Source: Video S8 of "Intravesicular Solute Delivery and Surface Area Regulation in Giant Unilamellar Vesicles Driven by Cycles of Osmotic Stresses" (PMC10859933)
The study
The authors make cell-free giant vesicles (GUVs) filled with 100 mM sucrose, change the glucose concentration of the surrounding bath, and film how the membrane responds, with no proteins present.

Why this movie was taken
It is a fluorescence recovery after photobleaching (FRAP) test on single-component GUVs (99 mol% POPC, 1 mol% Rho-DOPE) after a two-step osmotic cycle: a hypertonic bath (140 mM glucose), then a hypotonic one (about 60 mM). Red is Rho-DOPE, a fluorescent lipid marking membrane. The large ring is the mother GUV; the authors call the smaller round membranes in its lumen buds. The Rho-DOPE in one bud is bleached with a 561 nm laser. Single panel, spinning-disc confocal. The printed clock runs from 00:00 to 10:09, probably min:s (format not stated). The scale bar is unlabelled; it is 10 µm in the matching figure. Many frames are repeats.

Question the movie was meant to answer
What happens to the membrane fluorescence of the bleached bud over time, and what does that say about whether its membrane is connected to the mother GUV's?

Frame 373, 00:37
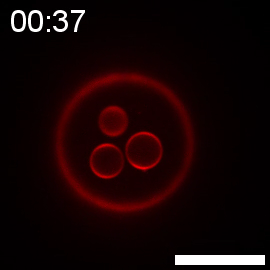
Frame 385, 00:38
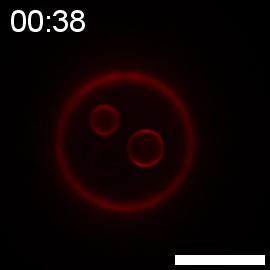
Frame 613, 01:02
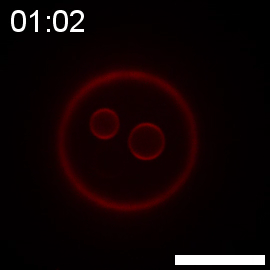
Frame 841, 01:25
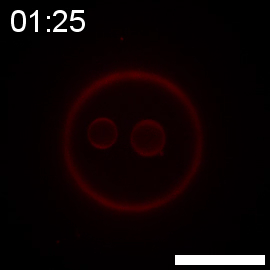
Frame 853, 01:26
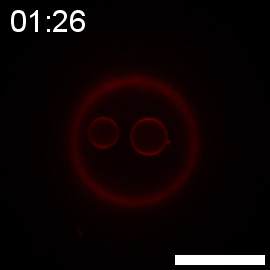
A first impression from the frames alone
The visible buds jostle quickly but roam far less over ten minutes than weakly buoyant free spheres should. Seen: in the sampled frames both bud centres stay within roughly 3.5 µm of the mother's axis. Their gap runs from zero to just over 2 µm. The largest stays right or upper right of the smallest, and both stay near one wall, since sections at the equator are empty. Steps of about 0.5-1 µm occur within seconds. Known physics: a 4 µm sphere in water has a free diffusion coefficient near 0.1 µm²/s. Even slowed several-fold by the wall, it should spread by several micrometres or more in ten minutes. If lumen and buds both sit near 60 mM (sucrose and glucose respectively), the density difference is only about 4 kg/m³, so thermal energy could lift the larger bud roughly 3 µm off the wall and the smaller one more than 5 µm. The observed confinement looks tighter. Inference: unresolved necks or tethers, a bud-to-bud link left from a bud chain, a local hollow in the cap, crowding by the dark bud, or a larger density difference than assumed. Sealing was tested only for the bleached bud. One slow trajectory is weak statistics.

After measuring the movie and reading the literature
Confined buds: a twofold scale-bar error explains it
The small vesicles inside the big one seemed to wander too little, but the movie's scale bar is 20 µm rather than the assumed 10 µm, and at the right size free, slightly buoyant spheres under a curved roof would wander about as far in ten minutes.

This concerns two buds in one vesicle. They stay near one pole, jostle over seconds and wander slowly over ten minutes. The question was whether they wander too little to be free. Nothing shows that they do; the apparent shortfall comes from the scale.

The movie's bar had been taken as 10 µm. The supplement states 20 µm. The figure agrees, because its 10 µm bar is about a third of the vesicle's width and the movie's about two thirds. All five other movies opened agree: four with 20 µm legends have 90-pixel bars, the one with 10 µm has 45. The buds are therefore about 7.8 and 6.4 µm across in a mother about 39 µm across.

Doubling size multiplies buoyant force eightfold. With equal 60 mM sugars (assumed), heat lifts the buds only about 0.4 and 0.8 µm from the roof, which would keep both near one pole. The buds ranged up to 6.3 and 8.0 µm from the axis, their lateral gap ran from 0.4 to 4.9 µm, and the line joining them swung through 118°. Diffusion was 0.034 and 0.044 µm²/s, about 60% of the free value, plausible near a wall. At the mistaken scale it would be about 7%, implausible for a free sphere (inference).

Simulated free buoyant spheres reproduced ten of ten spread statistics (joint p 0.27; 0.175 with a second seed). Half-scale spheres with ordinary mobility failed at 3.7, 8.5 and 20 kg/m³ (p <0.005), recreating the puzzle. Buds pinned within 2 or 5 µm, or linked within 1 µm, were rejected.

Some results limit this. Contrasts of 1-5 kg/m³ all pass jointly, so the track does not measure buoyancy. Half-scale spheres with diffusion slowed to the measured value also pass (p 0.19), so spread alone does not prove the scale; the bars and diffusion do. The large bud's maximum is somewhat low and the bearing sweep high, outside 5-95% in some settings. A slack 5 µm link is not rejected (p 0.09), and a neck sliding in fluid membrane cannot be excluded by motion. Neither bud was bleached.

Other movies offer context only: attached buds show tethers by eye, and much smaller ternary post-cycle buds appear in near-equatorial sections, though composition differs.

The paper already calls the daughters free-floating and invokes buoyancy for clustering, and shows stills without trajectories. Wall-slowed motion inside giant vesicles is known. The puzzle is a misread scale bar.

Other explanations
1. Fixed tether. Each bud centre held within 2 µm of its start: joint p <0.004; within 5 µm: p 0.003. A longer tether is untested. A short neck on fluid membrane could slide with the bud, so motion cannot exclude it (inference). About 5% for a real restraint.

2. Bud-to-bud link. Gap limited to 1 µm: joint p <0.004. Slack link up to 5 µm not rejected (p 0.09). About 3%.

3. Larger density contrast. At correct scale 8.5 kg/m3 fits badly jointly (p 0.01), and 40 kg/m3, implied by the paper's quoted 0.99 vs 1.03 g/cm3, is far too tight. At half scale, 8.5 and 20 also fail.

4. Crowding by the dark bud. A faint ring persists at its site to about frame 600, not followed later. Two-bud simulation fits too (p 0.20), so its effect is undetermined.

5. Hollow in the cap: untested, not needed.

6. Tracking or focus artefact: focus jumps masked; not the cause.

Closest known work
Nearest: PMC10859933 (source, opened): same movie; free-floating buds and buoyant clustering already stated; motion not measured.

PMC9354240 (opened): about 1.2 µm coacervate particles tracked inside GUVs; subdiffusive without fuel, attributed to confinement and wall drag. Same: confined, wall-slowed motion. Differs: smaller particles, no buoyant cap.

PMC10883059 (opened): theory that small density differences strongly affect large vesicles. Differs: adhesion and shape on a planar substrate.

PMC8785185 (opened): daughters form inside GUVs on osmotic cycling; no lumen motion in the passages read.

Searches 25, 26, 29, 31, 35 found no tracking of daughter vesicles in a mother GUV. What is left as new: only an unremarkable trajectory for 2 buds.

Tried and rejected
Noise autocorrelation for native pixel size: dominated by compression or resampling, uninformative. First tracker lost the small bud at focus jumps; rebuilt and masked. Bleached bud: faint ring to about frame 600 only. S6 attached buds as control: by eye only, not tracked. Estimating the density contrast from the spread: fails, 1-5 kg/m3 all fit. Using spread alone to prove the scale: fails, half scale with slowed D also fits.

